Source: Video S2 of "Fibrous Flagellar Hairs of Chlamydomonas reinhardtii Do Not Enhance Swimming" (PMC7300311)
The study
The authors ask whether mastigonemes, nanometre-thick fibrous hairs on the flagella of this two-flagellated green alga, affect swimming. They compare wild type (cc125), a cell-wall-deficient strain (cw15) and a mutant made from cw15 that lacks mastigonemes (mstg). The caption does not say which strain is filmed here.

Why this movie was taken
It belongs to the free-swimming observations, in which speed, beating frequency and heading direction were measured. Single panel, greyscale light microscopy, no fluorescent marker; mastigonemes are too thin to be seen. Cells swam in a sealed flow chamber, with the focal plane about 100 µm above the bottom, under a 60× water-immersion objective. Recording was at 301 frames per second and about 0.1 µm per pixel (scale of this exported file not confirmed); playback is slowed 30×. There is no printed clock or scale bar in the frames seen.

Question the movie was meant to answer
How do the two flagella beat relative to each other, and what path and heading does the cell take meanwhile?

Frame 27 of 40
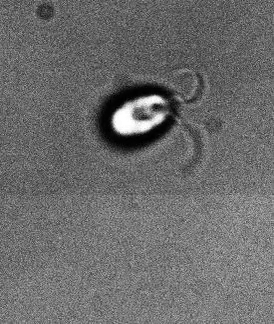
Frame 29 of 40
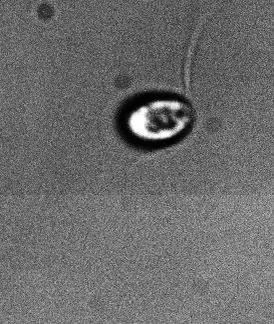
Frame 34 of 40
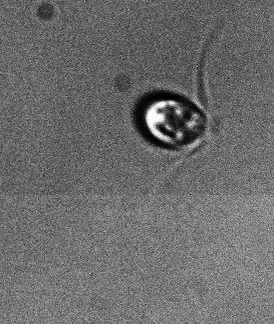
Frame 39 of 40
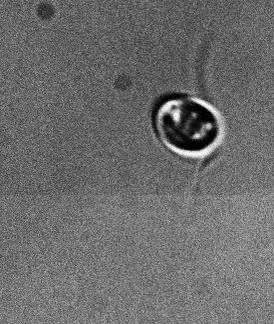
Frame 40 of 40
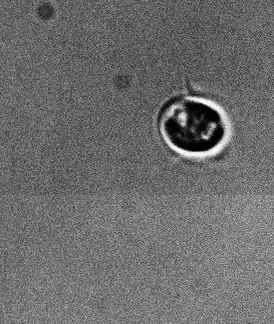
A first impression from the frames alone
The leading flagellum loses its phase lead, mostly within one beat and apparently by falling back itself. Seen: comparing frames five apart, the partner is already an unrolled wide arc at frames 27 and 32 while the outer flagellum is still a tight loop. At frame 37 the partner is still a curled loop and matches the outer one. At frames 28 and 33 the partner is broadside or beyond while the outer reaches ahead; at frame 38 the two are extended at similar angles. Loop shape does not depend on the uncertain body axis, so the shape change at frame 37 is stronger evidence than the angles. The outer flagellum is near broadside at frames 24, 29, 34 and 39, so its own timing looks steady. Established: the two flagella have different intrinsic frequencies and are coupled mechanically, so they can recover from phase perturbations. Inference: this may be recovery of synchrony in a free-swimming cell, with the leader delayed more than the follower is advanced. About five samples per beat make this tentative.

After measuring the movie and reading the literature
A swimming alga's flagella partly realign after turning
In one hairless mutant alga filmed during one turn, the inner flagellum opens into its power stroke a fifth to a third of a beat early in three beats, and about half of that lead is lost in the fourth and last beat; which flagellum changed its timing could not be settled.

What speaks against the finding comes first. It rests on one cell, one turn and one beat after the change; which flagellum altered its timing comes out differently from two frame pairs; and persistence cannot be tested because the movie stops at frame 40.

The cell is a mutant without flagellar hairs: Fig. S1 shows frames 22-30 by eye and names the strain. The authors attribute this turn to one flagellum sweeping a larger area and use another movie for slips.

Seen in the pixels: at frames 22, 27 and 32 the inner flagellum is an open arc (turning about -110 degrees each), while at frame 37 it is curled (-254 degrees). Frames are not repeated, and a beat lasts 5.08 frames, so every fifth frame can be compared.

The cell tilts as it turns. I therefore fitted both flagella together to the waveform of the held cell in Video S3, with one free tilt shared by both. The inner flagellum led in 3 of 3 earlier beats: 0.28 at frame 22, 0.30 and 0.21 at 27 and 28, 0.32 and 0.21 at 32 and 33. In the last beat the lead was 0.16 at 37 and 0.08 at 38. It fell by about half, with no fall between the two beats before. At 38 the old lead is rejected in 12 of 12 refits; at 37 it is still tolerated and beats zero lead in 12 of 12. The method returned -0.08 to 0.06 for the synchronous held cell and missed known synthetic leads by up to 0.14, so the margin is modest.

Two parts of the first reading weaken. The lead is near zero when both flagella are looped one frame earlier (21, 26, 31), so the inner one may simply open faster, as unequal waveforms would give; the template cannot separate that from phase. And 'the leader falls back' is not established: from 32 to 37 the inner one is delayed by 0.18 with the outer steady, but from 33 to 38 the outer advances 0.09 and the inner is delayed 0.04.

Cause is untested. In held cells, lag, slips and stable synchrony are described, as is recovery after fluid pulses; body rocking is cited as restoring synchrony. What remains new is one tentative example in a free-turning mutant. Video S1 is end-on and cannot serve as a repeat. Faster filming of many turning cells, with the beat plane resolved, is needed.

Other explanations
These overlap and are not meant to sum to 100%.
1. Waveform or swipe asymmetry relaxing, no change of phase locking: about 40%. For: near-zero lead in loop frames; authors' caption. Against: none decisive; the template assumes the same waveform on both sides and cannot separate waveform from phase.
2. Projection or template error, lead really unchanged: about 25%. For: outline length falls from about 105 to 73 px and the halo reverses by 39-40; lead 0.26 is tolerated at 37; null error up to 0.08. Against: 0.26 rejected at 38 in 12 of 12 refits.
3. True relocking mainly by delay of the leader: about 15%. For: partner -0.18 from 32 to 37. Against: at 33 to 38 the partner was delayed more than the outer advanced in only 10% of pairings.
4. Relocking with both flagella adjusting: about 15%. For: mean of the two pairs. Against: rests on averaging two disagreeing pairs.
5. Sampling artefact of five-frame steps: under 5% (beat 5.08 frames).
6. Full slip with an extra beat: under 10%; no extra beat seen.

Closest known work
Nearest opened: PMC3973360 (Wan, Leptos, Goldstein 2014). Same: persistent lag between flagella, globally stable synchrony, return after slips. Differs: pipette-held wild type, thousands of beats, slips by whole beats of a faster trans mode. Left as new: only a partial loss of lead, with no extra beat, in one free-turning mstg cell.
PMC7616081 (opened): recovery after fluid pulses, about 20 beats; imposed disturbance, held cells.
PMC8323821 (opened): cites Geyer et al. 2013 for body rocking restoring synchrony after desynchronisation, and shows phase difference can steer an isolated flagellar apparatus. Geyer 2013 was not found by search and not opened; it is probably closer still, a lead only.
PMC11098555 (opened): coupling mainly from cis to trans; cannot be applied here as cis/trans is unknown.
PMC7616080: title and abstract only (antiphase ptx1).

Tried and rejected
Angles to an ellipse-fitted body axis: halo changes make the axis unsafe. Fits with almost no tilt: poor, rms up to 7.6 px. First fits with 250 tilts: too scattered at 37-38, replaced by; they gave a larger loss (0.12, 0.05) than the finer ones (0.16, 0.08), so the earlier wording that most of the lead was gone was too strong. Frames 24, 25, 29, 30, 34, 35, 39, 40: viewed, not fitted, one flagellum mostly hidden or clinging. First-half beat period (5.59 frames, R2 0.73): unused, flagella out of focus. Shape phase in Video S1: abandoned, cell end-on.

